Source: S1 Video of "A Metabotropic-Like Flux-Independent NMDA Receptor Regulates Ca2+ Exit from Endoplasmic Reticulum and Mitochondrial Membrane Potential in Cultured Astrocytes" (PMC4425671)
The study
The authors culture astrocytes from the cortex of newborn Wistar rats and test whether they have NMDA-type glutamate receptors and what applying NMDA does to calcium inside the cells and to their mitochondria.

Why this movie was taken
It accompanies the calcium imaging and was recorded at a faster frame rate than the standard recordings, to follow calcium within the cell. Cells are loaded with Fluo-4-AM, a dye that is brighter when free calcium is higher; shown in grey, single panel. The file has no descriptive caption. From the text, the treatment is most likely NMDA (1 mM in the main experiments), but the dose and moment of addition for this movie are not stated. In the standard recordings, widefield fluorescence was taken at 20 frames per min, with perfusion of the drug starting after 120 s of baseline; these settings may not apply here. Frame interval, magnification and scale are not given.

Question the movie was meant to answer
Does the calcium signal change during the recording, and if so, when and in which parts of the cell?

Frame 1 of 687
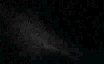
The astrocyte is at rest or close to it, holding free cytosolic calcium low: Fluo-4 is only faintly above background through a broad cell body that tapers into what is probably a process. Fluo-4 is not ratiometric, so dimness alone could also reflect light dye loading or a thin cell, and this frame serves mainly as the reference for later change. The slightly brighter band toward the tapered end may simply be thicker cytoplasm, and I cannot make out a nucleus or organelles.

In astrocytes generally, plasma-membrane and ER pumps keep resting calcium near 100 nM, while the ER stores far more. Calcium can rise by entry through membrane channels or by release from the ER through IP3 receptors, often downstream of G-protein-coupled receptors; release can regenerate itself and travel as a wave, and mitochondria take up part of the load.

The experiment probably applies NMDA to ask whether these cells have working NMDA receptors. Classical receptors would pass calcium directly across the membrane, though magnesium blocks them at negative resting potentials; a store-dependent response might instead begin at one site and spread. Where and how fast Fluo-4 brightens could hint at the route, but would not prove it without blockers.

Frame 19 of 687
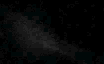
The astrocyte is still holding its cytosolic calcium low and steady. Fluo-4 stays faint through the cell body and the tapering end, with no local site that brightens and persists and no front moving through the cytoplasm. The signal is flat up to frame 17 and then dims abruptly at frame 19, by more than the usual flicker; the cell-free background drops at the same moment, nearly to black, so I read this as a shift in overall signal level and not as a fall in calcium.

The brighter band toward the taper keeps its place, which fits a fixed feature such as thicker cytoplasm better than a passing release event, though a standing calcium difference cannot be excluded. A flat baseline suggests that entry and leak are being matched by pumping, probably before any drug has reached the cell, although the moment of addition is unknown. Release events too small or brief to rise above this noise could still be occurring.

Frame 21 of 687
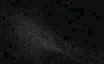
The astrocyte shows no calcium change that I can separate from a shift in overall signal level. Fluo-4 looks slightly brighter through the cell body and the tapering end, but the cell-free background has lifted at the same step and by a similar amount, so the contrast between cell and surroundings is about the same. A cytosolic calcium rise would be expected to brighten the cell over its background, and release from the ER would probably start at one site and spread. Here the brighter band toward the taper keeps its place and no front leaves it.

The simplest reading is that entry, leak and pumping remain in balance and that this is still baseline. A small, uniform rise hidden under the background shift cannot be ruled out; it would have to persist after the background settles to count as a response.

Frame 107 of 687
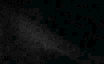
The astrocyte is still holding its cytosolic calcium at a low, steady level. The slight brightening noted at frame 21 did not last: Fluo-4 and the cell-free background had both dropped back by frame 35, and the cell then stayed about as faint through frame 107. By the test set in the last note, that was a shift in overall signal and not a calcium response.

No part of the cell body or the tapering end brightens and stays bright, and no front crosses the cytoplasm. The brighter band toward the taper blurs and sharpens with the noise but keeps its place, which again favours thicker cytoplasm over release from a store. Pumping is probably still matching leak and entry. Either the drug has not yet reached the cell, or any response so far is too small to detect; without a marked addition time these cannot be told apart.

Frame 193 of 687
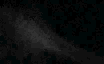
The astrocyte is starting to let cytosolic calcium creep upward. Fluo-4 begins a steady, slow climb at about frame 104 to 107 and by frame 193 is roughly 25% above baseline, while the cell-free background stays dark and dims very slightly. Unlike the step at frame 21, this gain is in the cell relative to its surroundings; it is small but sustained, and well outside the flicker of the baseline.

The absolute gain is largest in the middle of the cell body, but in proportion to its own baseline each part, from the end away from the taper to the taper itself, has risen by a similar amount, and no front crosses the cytoplasm. Entry or slow store release is probably outpacing pumping slightly throughout the cell. A regenerative, IP3-driven wave would usually rise more abruptly from one site, so this looks more like a cell-wide shift in balance than a wave, though a weak, slow signal cannot settle the route. A small focus drift could also brighten the cell this way, and linking the rise to NMDA would need the addition time.

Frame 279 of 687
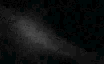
The astrocyte is now raising its cytosolic calcium clearly, and the rise is uneven: it accelerates first at the end of the cell away from the taper. The creep seen at frame 193 continues at about the same pace to roughly frame 224 to 243, when that end speeds up; the cell body follows from about frame 256 to 272, while the far taper still creeps. The cell-free background stays dark.

By frame 279 Fluo-4 is nearly twice its baseline at the end away from the taper and through most of the body, about 1.5 times at the start of the taper and only about 1.2 times in the far taper. Thickness alone does not explain this, because it scales baseline and gain together. The brightest spot has also moved from the band near the taper into the body.

The calcium signal therefore seems to enter or start at or beyond the end away from the taper, which reaches the edge of the field, so a neighbouring cell cannot be excluded as its source. Supply now outpaces pumping there first. Calcium-assisted ER release, entry concentrated at that end, or drug arriving there first could each give this start; the link to NMDA remains an inference.

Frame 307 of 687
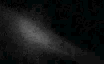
The astrocyte keeps raising its cytosolic calcium, and the zone of fastest rise has moved from the end away from the taper into the cell body. Fluo-4 climbs by fairly even steps from frame 279 to 307, while the cell-free background stays dark, so supply is still outrunning pumping and mitochondrial uptake.

Relative to its own baseline, the body now gains fastest, the end away from the taper, which led before, gains more slowly, and the taper lags, least and last in its far part. By frame 307 the body is about 2.5 times its baseline but the far taper only about 1.4 times. This is a broad, shallow front travelling along the cell toward the taper, not a pattern scaling up everywhere at once. The bright core keeps its place and probably marks the thickest cytoplasm, perhaps over the nucleus.

A rise that reaches successive regions in order could be regenerative ER release spreading through the cytoplasm, as in other astrocyte calcium waves, or calcium or a messenger such as IP3 diffusing from the leading end. Drug sweeping slowly along the cell is another possibility. Entry that was simultaneous and equal everywhere fits less well. Whether NMDA drives it remains unproven here.

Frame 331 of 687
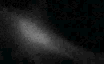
The astrocyte's calcium rise is now advancing into the taper. Fluo-4 in the cell body still climbs from frame 307 to 331 with no plateau while the cell-free background stays dark, but in proportion to its baseline the start of the taper now gains fastest, the far taper has sharply sped up, and the end away from the taper, where the rise began, is slowing.

The taper is not merely emerging from the noise: its signal had crept slowly up to about frame 300 and then turns sharply upward, later than in the body. The order, from the end away from the taper through the body and into the taper, therefore supports spread along the cell. The turn is steeper in the taper than at the leading end. Passive diffusion alone would be expected to blur the rise with distance, so this favours a signal renewed as it travels, probably by calcium-assisted ER release or by local entry. The core keeps its elongated oval outline as it brightens, which fits a fixed structure, probably the nucleus or the thick cytoplasm around it.

Drug reaching the taper last, or a thin process responding faster once it starts, could still mimic part of this.

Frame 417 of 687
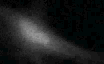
The astrocyte's calcium rise is finished: the front has run the length of the visible cell, and supply and removal have come into balance at a raised level. From frame 331 to about 353 the far taper gains fastest in proportion to its baseline while the body slows. All parts then level off together, reaching a maximum near frame 397 with only a very slight decline by frame 417. The cell-free background stays dark.

With the maximum known, the order can be stated: the end away from the taper reached half its rise at about frame 280, the middle of the body at about 304 to 310 and the far taper at about 325, so the signal took some 45 frames to cross the visible cell. The leading end and the far taper end at a similar multiple of baseline, near 2.9 and 2.7, so a difference in amplitude does not explain the lag. The core rises more, to about 4 times; a nuclear contribution is possible, since Fluo-4 binds calcium more tightly in the nucleus in cardiac myocytes (PMC6373492).

Faster pumping as calcium rises, mitochondrial uptake, or weakening entry or release could each stop the rise. Fluo-4 also responds less as it fills with calcium, so the plateau may be partly the dye.

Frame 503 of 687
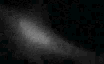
The astrocyte has passed its calcium peak and is slowly bringing cytosolic calcium down, so removal now probably exceeds supply. Fluo-4 in the cell body is still within about 3% of its maximum at frame 431, then falls steadily and by frame 503 is some 13% below its level at frame 417, while still well above the early baseline. The cell-free background stays dark.

Unlike the rise, which travelled from the end away from the taper toward the taper, the fall shows no clear order: body, taper and opposite end fade together, in proportion, and the core keeps its oval outline. That suggests pumping distributed over the plasma membrane and ER, perhaps with mitochondrial uptake. Supply may also be weakening through receptor desensitisation, store depletion or drug washout, but none of these is tested here.

Photobleaching or dye leakage could contribute to this fade. At this rate, however, bleaching alone would have dimmed the cell by about a tenth over the early baseline, if illumination was constant, and no such loss occurred, so it is unlikely to be the whole cause unless the slow creep hid it.

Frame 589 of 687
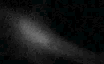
The astrocyte is still lowering its cytosolic calcium, slowly and incompletely. Fluo-4 in the cell body falls at a nearly constant pace from frame 503 to 589, losing about 15% over the interval, while the cell-free background stays dark. The signal remains well above the early baseline, and the fall is several times more gradual than the main climb.

Some entry or store release may be continuing, or mitochondria may be handing back calcium they took up earlier, but without a known frame interval the pace of the fall cannot show which. The oval core loses most in absolute terms and the faint taper least, while in proportion they fade by similar amounts, so the whole pattern is scaling down and no clearing front crosses the cell. If the core includes the nucleus, its calcium is probably following the cytosol through the nuclear pores.

A fade this slow and uniform is also what bleaching or dye leakage would give, so some recovery is likely but its size is not established.

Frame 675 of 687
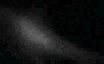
The astrocyte is still bringing cytosolic calcium down and has not returned to its resting level close to the end of the recording. Fluo-4 in the cell body keeps falling from frame 589 to 675, by about 12%, but at a slower pace than before, while the cell-free background stays dark. The oval core and the cytoplasm around it fade together, with no second rise and no part clearing first, so removal is probably exceeding a continuing but weakening supply throughout the cell.

A slowing fall is what pumps would give as the load they work on shrinks, though the frame interval is unknown and bleaching or dye loss may still contribute.

Overall, the cell shows a slow cell-wide creep, then one larger rise that starts at the end away from the taper and travels into the taper, then a partial decline without a clear order. That sequence favours spread through the cytoplasm, probably with renewed store release or local entry along the way, over simultaneous entry everywhere, but it identifies neither the molecular route nor NMDA as the trigger.

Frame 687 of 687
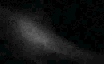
The astrocyte ends the recording with its cytosolic calcium apparently still raised, and does not measurably change it between frames 675 and 687. Fluo-4 in the oval core, the surrounding cytoplasm and the taper varies no more than the flicker between neighbouring frames, and no local release, second rise or clearing front appears.

Over so short a stretch, a slow continuing decline and a new balance between supply and removal would look alike, so I cannot say whether the cell would have recovered fully. If the remaining signal is calcium, some entry, store release or mitochondrial return is probably still offsetting the pumps. Bleaching or dye loss would lower Fluo-4, so they cannot explain why it stays above the early baseline, although a lasting focus change could. A washout, a calcium-free bath or store depletion would be needed to tell what sustains it.

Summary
An astrocyte keeps cytosolic calcium low by pumping it out of the cell and into the ER, with mitochondria taking up part of any load. Calcium rises when entry or ER release outpaces removal. Here the cell held a low, steady level to about frame 104; the step at frame 21 was shared by the background. Fluo-4 then crept up evenly throughout the cell, by about 25% at frame 193. A larger rise followed, and it travelled: it accelerated first at the end away from the taper, from about frame 224 to 243, then in the body (256 to 272), and last in the far taper (about 300). Half-rise moved from about frame 280 to 325 along the visible cell. The signal peaked near frame 397, at about 4 times baseline in the core and about 3 times elsewhere, then declined with no clear order and at frame 687 still kept roughly half of its rise. Supply probably exceeded removal during the climb and fell behind it later, although bleaching or dye loss could contribute to the fade. Real times are unknown, and NMDA as trigger is an inference.

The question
The movie largely answers the question in frames, though not in real time. Calcium very probably changed: Fluo-4 is faint at frames 1 and 107, stronger at 307, highest at about 371 to 429, and partly recovered at 687, while the background stays dark. A focus change would not readily produce a rise that passes along the cell in order. The rise leads at the end away from the taper, which meets the edge of the field, crosses the body and reaches the far taper some 45 frames later. Its true starting point may lie outside the field, even in a neighbour. No ER or mitochondrial signal or entry route is identified, and the moment of drug addition is not marked.

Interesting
1. An even creep precedes a travelling rise, and the rise becomes steeper toward the taper. Slow entry or messenger build-up could prime the whole cell until calcium-assisted ER release starts at one end and renews itself along the way; passive diffusion alone should blur with distance. Drug sweeping along the cell, or a signal from a neighbour through gap junctions or ATP, as in cultured astrocyte waves (PMC5640625), could also set the order. The order is fairly sure, the mechanism is not. A tracer dye in the perfusate, calcium-free bath, thapsigargin, IP3-receptor block and gap-junction or ATP-receptor block would separate these. Both ionotropic and metabotropic actions of NMDA receptors have been reported in astrocytes (PMC6358855).

2. The core rises more, relative to its own baseline, than the rest of the cell, which thickness alone does not explain. The core may include the nucleus, where calcium could influence transcription, but Fluo-4 itself binds calcium more tightly in the nucleus, at least in cardiac myocytes (PMC6373492), and out-of-focus light raises the baseline of thin parts. Confidence is low. A nuclear stain with confocal imaging, or nuclear and cytosolic calcium sensors, would test this.

3. Recovery is incomplete at frame 687 and has no clear spatial order. Continuing supply, slowed removal or mitochondrial return could hold calcium up throughout the cell. The raised signal is fairly sure, the cause unknown. Longer recording with washout, a ratiometric dye and a mitochondrial calcium sensor, with and without uniporter block, would distinguish them.

